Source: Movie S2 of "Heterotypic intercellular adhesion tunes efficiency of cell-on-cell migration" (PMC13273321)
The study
The authors ask how adhesion between a migrating cell and the cells it moves across, through E-cadherin, affects migration. Their case is the primordial germ cells, which are carried into the midgut at gastrulation and must later cross its single-layered epithelium to reach the gonad. They combine live imaging, genetics and a computer model.

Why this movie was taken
It is part of the basic description of the process, with no E-cadherin manipulation, at higher magnification than Movie S1. The embryo carries nos-LifeAct-tdTomato, which labels the membrane and cortex of germ cells; gut epithelial cells keep some weaker residual label. Single panel, shown in inverted grey (dark = signal). Dorsal cross-sectional view of the gut, two-photon imaging, each frame a maximum intensity projection of 20 planes 2 µm apart, so cells at different depths can overlap. There are 13 frames; the printed clock runs from 00:00 to 01:00, read as hours:minutes, which fits the 5 min interval in the text. Scale bar 20 µm.

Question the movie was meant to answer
How do the germ cells' positions, shapes and contacts with one another change over this period, and does any gap or cell division appear in the surrounding epithelium?

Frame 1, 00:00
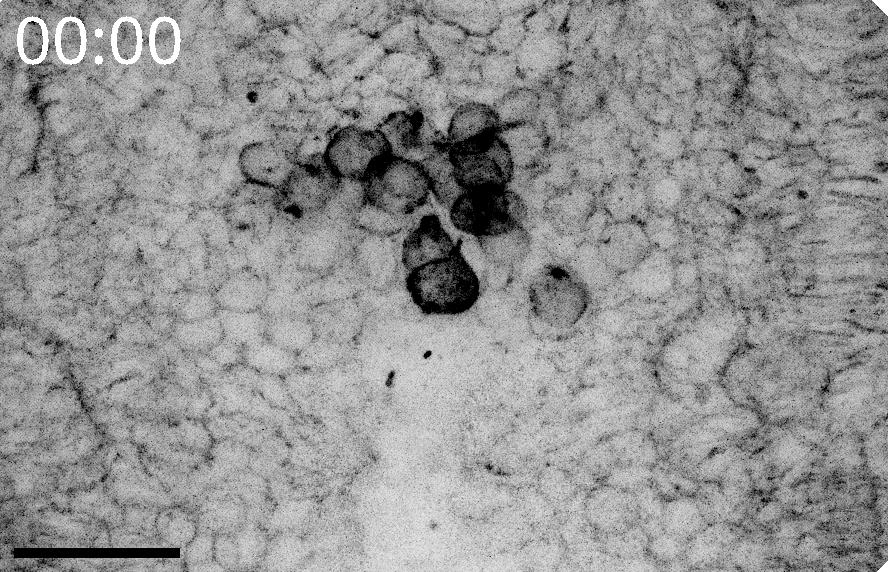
Primordial germ cells are at or close to the start of their exit from the midgut pocket that carried them inside at gastrulation. The gut wall around them is a single epithelial layer. In other work, the germ-cell receptor Tre1 points each cell's contractile rear toward the centre of the cluster and its front toward the gut wall, so that the cells pull apart as the epithelium loosens its own junctions (PMC7479147); E-cadherin could both hold germ cells together and give them grip on the epithelium. With no E-cadherin manipulation here, the movie asks how normal cells change contacts, shape and position, and whether the wall opens gaps or divides as they cross.

LifeAct marks the germ cells' actin-rich cortex. About a dozen are visible, most still grouped in two arms flanking a narrow pale cleft, probably part of the lumen; the wider pale zone beyond could be lumen or yolk. Many share dense borders, although overlap in the 40 µm projection can mimic contact. Most are round, but some look polarized: one of the pair beside the cleft tapers to an actin-rich tip, and a separate cell to the side carries a dense cortical patch. That cell may already have left the group. The weakly labelled epithelium shows no obvious gap or dividing cell; one frame cannot show who is moving.

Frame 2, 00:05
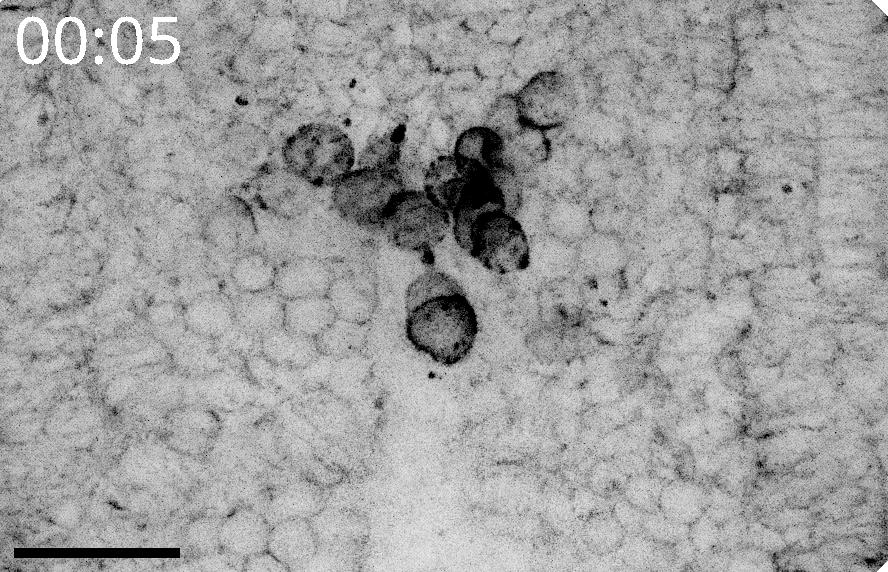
The germ cells are beginning to loosen their cluster, but unevenly: some contacts give way while others hold. The pair in the cleft has moved about 5 µm toward the wide pale zone and stands farther from both arms, yet its two cells still share a dense border. Because the nearest arm cells shifted the same way, gut movement probably accounts for part of this.

Cortical actin is being rearranged within minutes. The upper cell of the pair has rounded and its broad actin-rich tip has narrowed to, or been replaced by, a small knob between it and the left arm. This could be its own tail or a protrusion from the neighbour, perhaps the last contact between them. Another left-arm cell still has a dense lump at the tip pointing away from the cleft, either a polarized end or a piece of membrane resting on it.

A cell with a dense edge now lies beyond the right arm, while the isolated side cell has faded almost to background, probably because it sank within or out of the imaged depth. The epithelium shows no clear gap or division, so crossing remains unproven.

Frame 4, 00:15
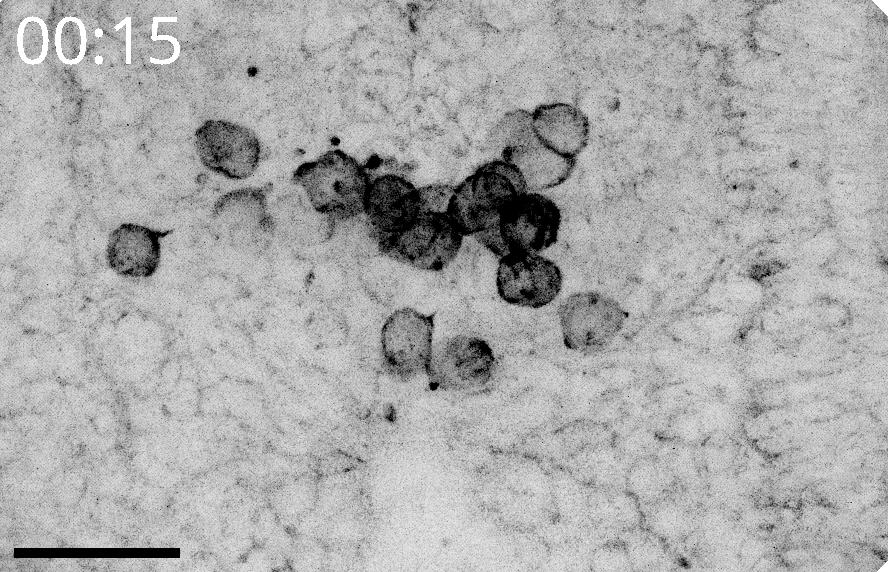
Individual germ cells are now leaving while the core stays adherent, so the cluster is dispersing cell by cell. The outermost left-hand cell moved about 6–7 µm outward in the last 5 min, much farther than its upper neighbour, so tissue drift alone is unlikely. It trails a thin LifeAct-rich tail toward the group, probably a stretched adhesion or retraction fibre. In other studies Tre1 orients RhoA activity and myosin to the germ-cell rear, and E-cadherin is enriched in the tails of separating cells, which would fit (PMC7479147).

The cleft pair supports that idea: a fine strand still reached toward the left arm at 00:10, but by 00:15 only a pointed corner remains and the pair has swung side by side, overlapping less. The knob noted earlier was probably part of this tether. The dense lump on the left-arm cell stands free as a speck by 00:10, so it may be shed membrane. The isolated side cell, if it is the same one, is distinct again and bears a small LifeAct-rich dot on its outward edge, which does not say whether that edge is front or rear.

The two arms now form a nearly continuous chain, although depth overlap may exaggerate contact. Beyond the outermost left cell, one rounded outline in the weakly labelled tissue is about 10 µm wide at 00:10, twice its neighbours, but no daughter pair follows by 00:15. No clear gap appears, so separation cannot yet be equated with crossing.

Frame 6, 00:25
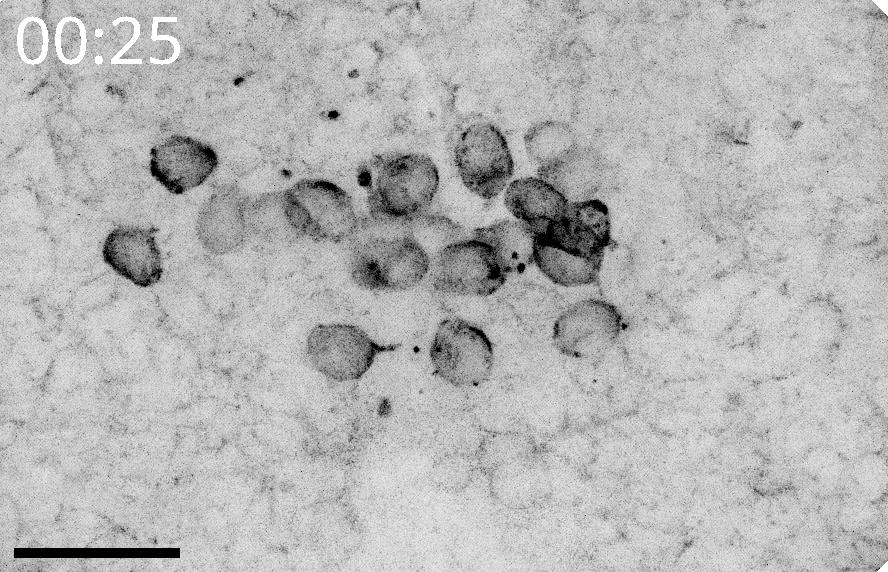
The cluster is now coming apart at its core as well as its edges, and the clearest separation looks like a pulled-out adhesion giving way. The cleft pair's cells go from touching to about 14 µm apart between centres in 10 min, mostly because the left cell moves while its partner stays near its place. The mover carries a LifeAct-rich tail about 3 µm long aimed at that partner, which marks the tail side as the rear. A dot between them may be shed membrane, though a similar one was there before they parted. In other work, actin foci between separating germ cells are either drawn into tails or snapped off and left in the gut cavity (PMC7479147). A core cell shows a comparable dense patch and dots facing the right-hand group.

The continuous chain has opened into separate cells, while the right-hand group stays overlapped. Departure is not steady: the outermost left cell has stalled, while its upper neighbour moved about 6 µm outward. The isolated side cell has barely moved, and a dot still sits at its outward edge.

The new spaces lie between germ cells; the epithelium shows no clear gap or division.

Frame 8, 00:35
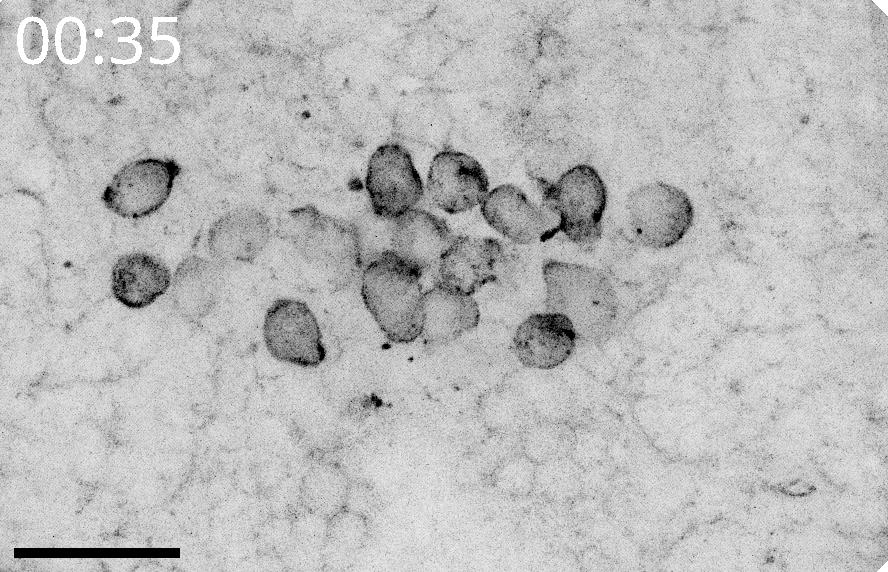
The germ cells keep dispersing, but each steers for itself, and losing a neighbour does not commit a cell to leaving. The left cell of the former cleft pair travels about 6 µm farther out while its thin tail shortens to a dense knob at the rear, so the tail probably retracted. Its former partner, if followed correctly, goes about 10 µm back into the core, with knobs behind it at 00:30 and specks left near its path, probably adhesion remnants.

The upper outlying cell keeps going, moving about 6 µm and elongating, with an actin-rich knob trailing. The isolated side cell shifts about 5 µm inward, but the dot at its outer edge stays where it was and stands alone by 00:30. The dot was therefore either snapped off the cell's rear or older debris it had been resting against.

The right-hand overlap opens, though one cell still reaches its neighbour through a dense, hook-like process. A round cell newly visible beyond it probably entered from another depth.

One epithelial outline beside the pale zone looks round and about 6 µm wide at 00:30, and at 00:35 two abutting outlines of 5–6 µm occupy that place. This could be a division, but neighbours of that size are common and one may simply have entered the projection. No clear gap is visible, so crossing remains unproven.

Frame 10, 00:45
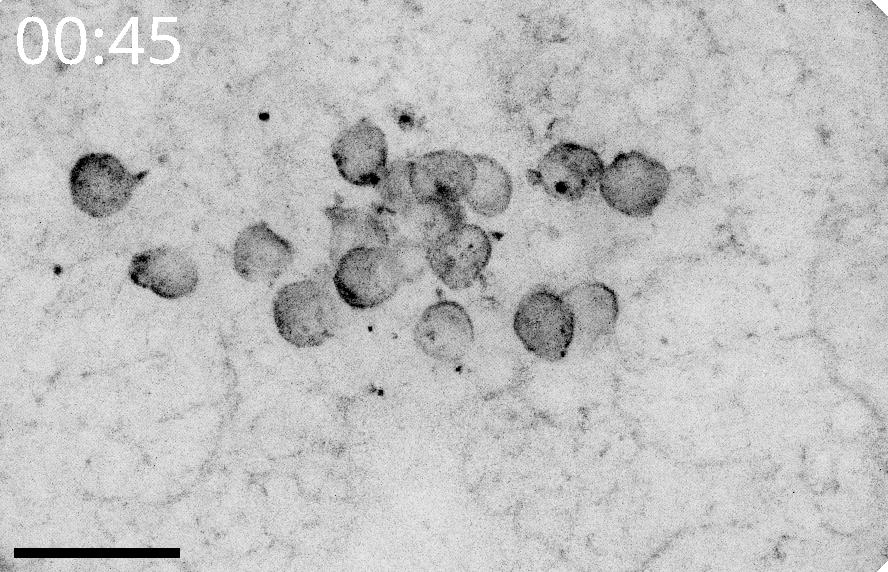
The germ cells are still breaking contacts, yet some turn back and new contacts form, so dispersal is a balance of detaching and re-attaching. The hook-like bridge on the right gave way within 5 min, leaving an actin-rich knob facing the lost neighbour. That cell now touches the round one beyond it, which closed in by about 4 µm; overlap could exaggerate this contact. A lower core cell also pulled free, its small knob still aimed at the group.

The trailing-knob pattern holds in the movers. The upper core cell went about 5 µm outward with its dense patch behind it, and the upper outlying cell about 5 µm, most of it in the first 5 min, re-extending a thin tail. The left cell of the former cleft pair lost its knob, rounded and drifted coreward, suggesting that polarity must be maintained for steady travel.

The core remains overlapped. The epithelium shows no clear gap or daughter pair, so crossing is still unproven.

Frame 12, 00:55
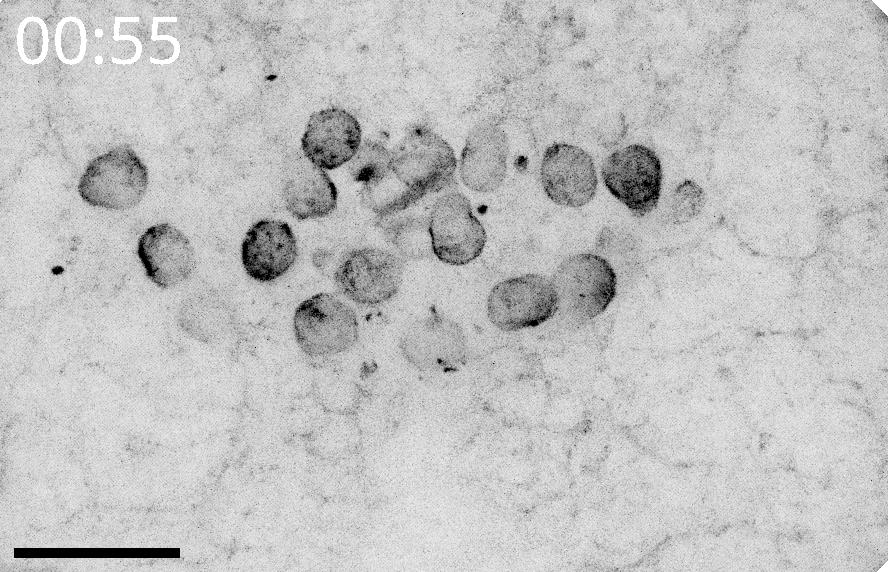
The core of the cluster is now giving way, and the germ cells there separate without the group as a whole spreading much farther. A left-side core cell becomes drawn out at 00:50, with a LifeAct-rich band reaching into the core. By 00:55 what is probably the same cell has moved roughly 5 µm and rounded, its dense edge facing the core, as expected if a stretched adhesion had pulled free.

Polarity also comes and goes. The upper outlying cell withdraws its tail and stalls, while the upper core cell slows as its rear patch breaks up. Both fit the idea that travel depends on a maintained rear.

The new right-hand contact parts within 5 min, so it was brief or only overlap. One core cell becomes two-lobed, perhaps squeezing or blebbing, though a second cell at another depth could look the same. The lower cell fades, probably leaving the imaged depth.

The remaining core cells look angular along a straight, dense band, consistent with contact or overlap. The epithelium shows no clear gap or division.

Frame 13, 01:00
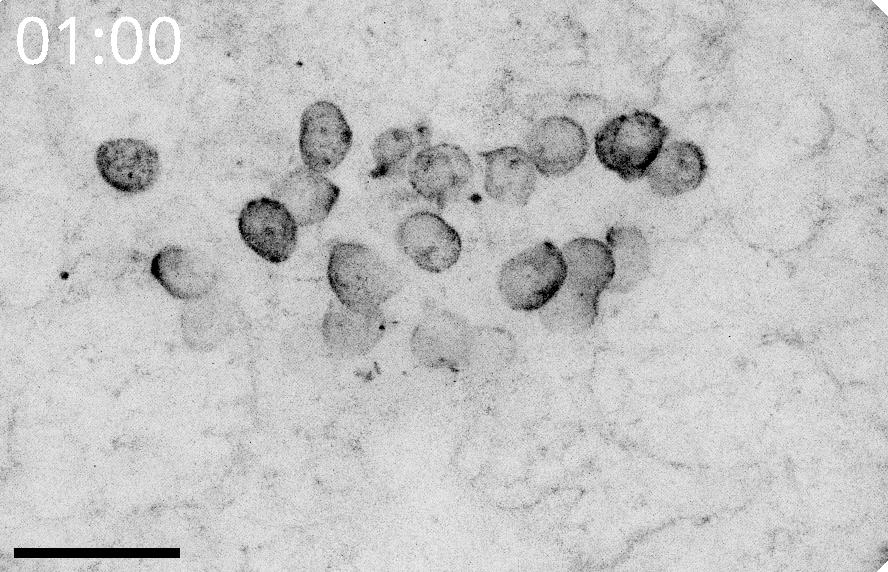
The core of the cluster finishes loosening, and the germ cells end the hour mostly as separately polarized cells that still touch in places. The straight dense band between core cells is gone, and rounded cells take its place. The cell that had just pulled out beside the core hardly moves, less than 1 µm, but its dense edge gathers into a LifeAct-rich point still aimed at the core, as if the rear contracts before or without travel. The two-lobed cell is now a single oval, so it probably relaxed from a squeeze, though a second cell leaving the projection remains possible.

On the far left, a cell moves about 3 µm inward, away from its dense edge, which again marks the rear, and the tailless upper outlying cell also comes inward by about 3 µm. Three upper right cells shift together by about 4 µm, so gut movement may be carrying them. The lower right cells stay overlapped as they were 5 min ago, one with a broad dense edge facing its neighbour, so this contact may be holding. Fainter cells appear, probably from other depths.

The faint epithelial outlines show no daughter pair or clear gap. The movie therefore shows uneven dispersal, while crossing of the wall stays unproven.

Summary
Drosophila germ cells disperse by giving up contacts with one another while an actin-rich rear forms and dissolves in each cell. Known work shows that Tre1 orients a contractile, RhoA- and myosin-rich rear that pulls cells apart, while E-cadherin stays on their surface (PMC7479147); E-cadherin can hold cells together or give them grip.

At 00:00 about a dozen visible cells lie mainly in two arms beside a probable lumen, spanning a little over 40 µm with the isolated side cell. By 00:15 the left outer cell has moved away trailing a LifeAct-rich tail and the span is about 64 µm, while core cells still overlap. The cleft pair separates by 00:25. By 00:35 the core has opened, although one former partner appears to have returned inward; the span reaches about 73 µm then only because a cell appears from another depth.

From 00:35 to 01:00 the overall width changes little (73–79 µm), but contacts turn over: a right-hand bridge breaks by 00:45, a new contact there parts by 00:50, and the core loosens further by 01:00. Cells entering or leaving the imaged depth, and gut movement, contribute to the pattern.

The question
The movie answers this partly. Positions and contacts are clear: a compact group (00:00) becomes a chain with leavers (00:15), then scattered cells (00:35), with some contacts remaining or re-forming (00:45, 01:00). Germ cells alternate between round, tapered and elongated shapes, and several movers trail knobs or tails (00:15, 00:35, 00:45).

No clear epithelial gap or division is visible. Two outlines come closest to a division: one about 10 µm wide at 00:10, and a round one at 00:30 whose place holds two abutting outlines at 00:35. Neither is followed to a certain daughter pair. This is weak evidence of absence, because the contrast of the epithelial label falls by more than half, the projection spans about 40 µm, and 5 min sampling could miss brief events. No germ cell is clearly seen crossing the wall, so dispersal cannot be equated with crossing.

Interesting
1. Most widening comes in the first 15 min and the width is nearly flat after 00:35, while contacts keep changing. The epithelium or surrounding tissue may confine the cells, or they may move mainly in depth, or have lost direction. Confidence is moderate for the plateau and low for the cause. Track cells in 3D relative to labelled gut nuclei and basement membrane.

2. The actin-rich rear is transient. The upper outlying cell stalls after withdrawing its tail, and the left cell of the former cleft pair turns back after losing its knob. Yet a cell beside the core barely moves while its rear gathers to a point (01:00), so a dense rear alone does not ensure travel. In later, separated germ cells, local RhoA activation can set direction (PMC7479147). Confidence is moderate for the association. Image Rho1 activity, myosin and E-cadherin faster during exit, then cut tails by laser or locally inhibit Rho1.

3. LifeAct-positive specks lie near separating cells, and one at the edge of the side cell stays in place as that cell moves off (00:30). Snapped-off actin foci left in the gut cavity are known from other work (PMC7479147), but some specks are present at 00:00, so older debris is possible. Confidence is moderate that some are shed, low for any one speck. Use a germ-cell membrane marker with an epithelial marker and faster 3D imaging to catch shedding or uptake, and test whether lowering E-cadherin reduces them.

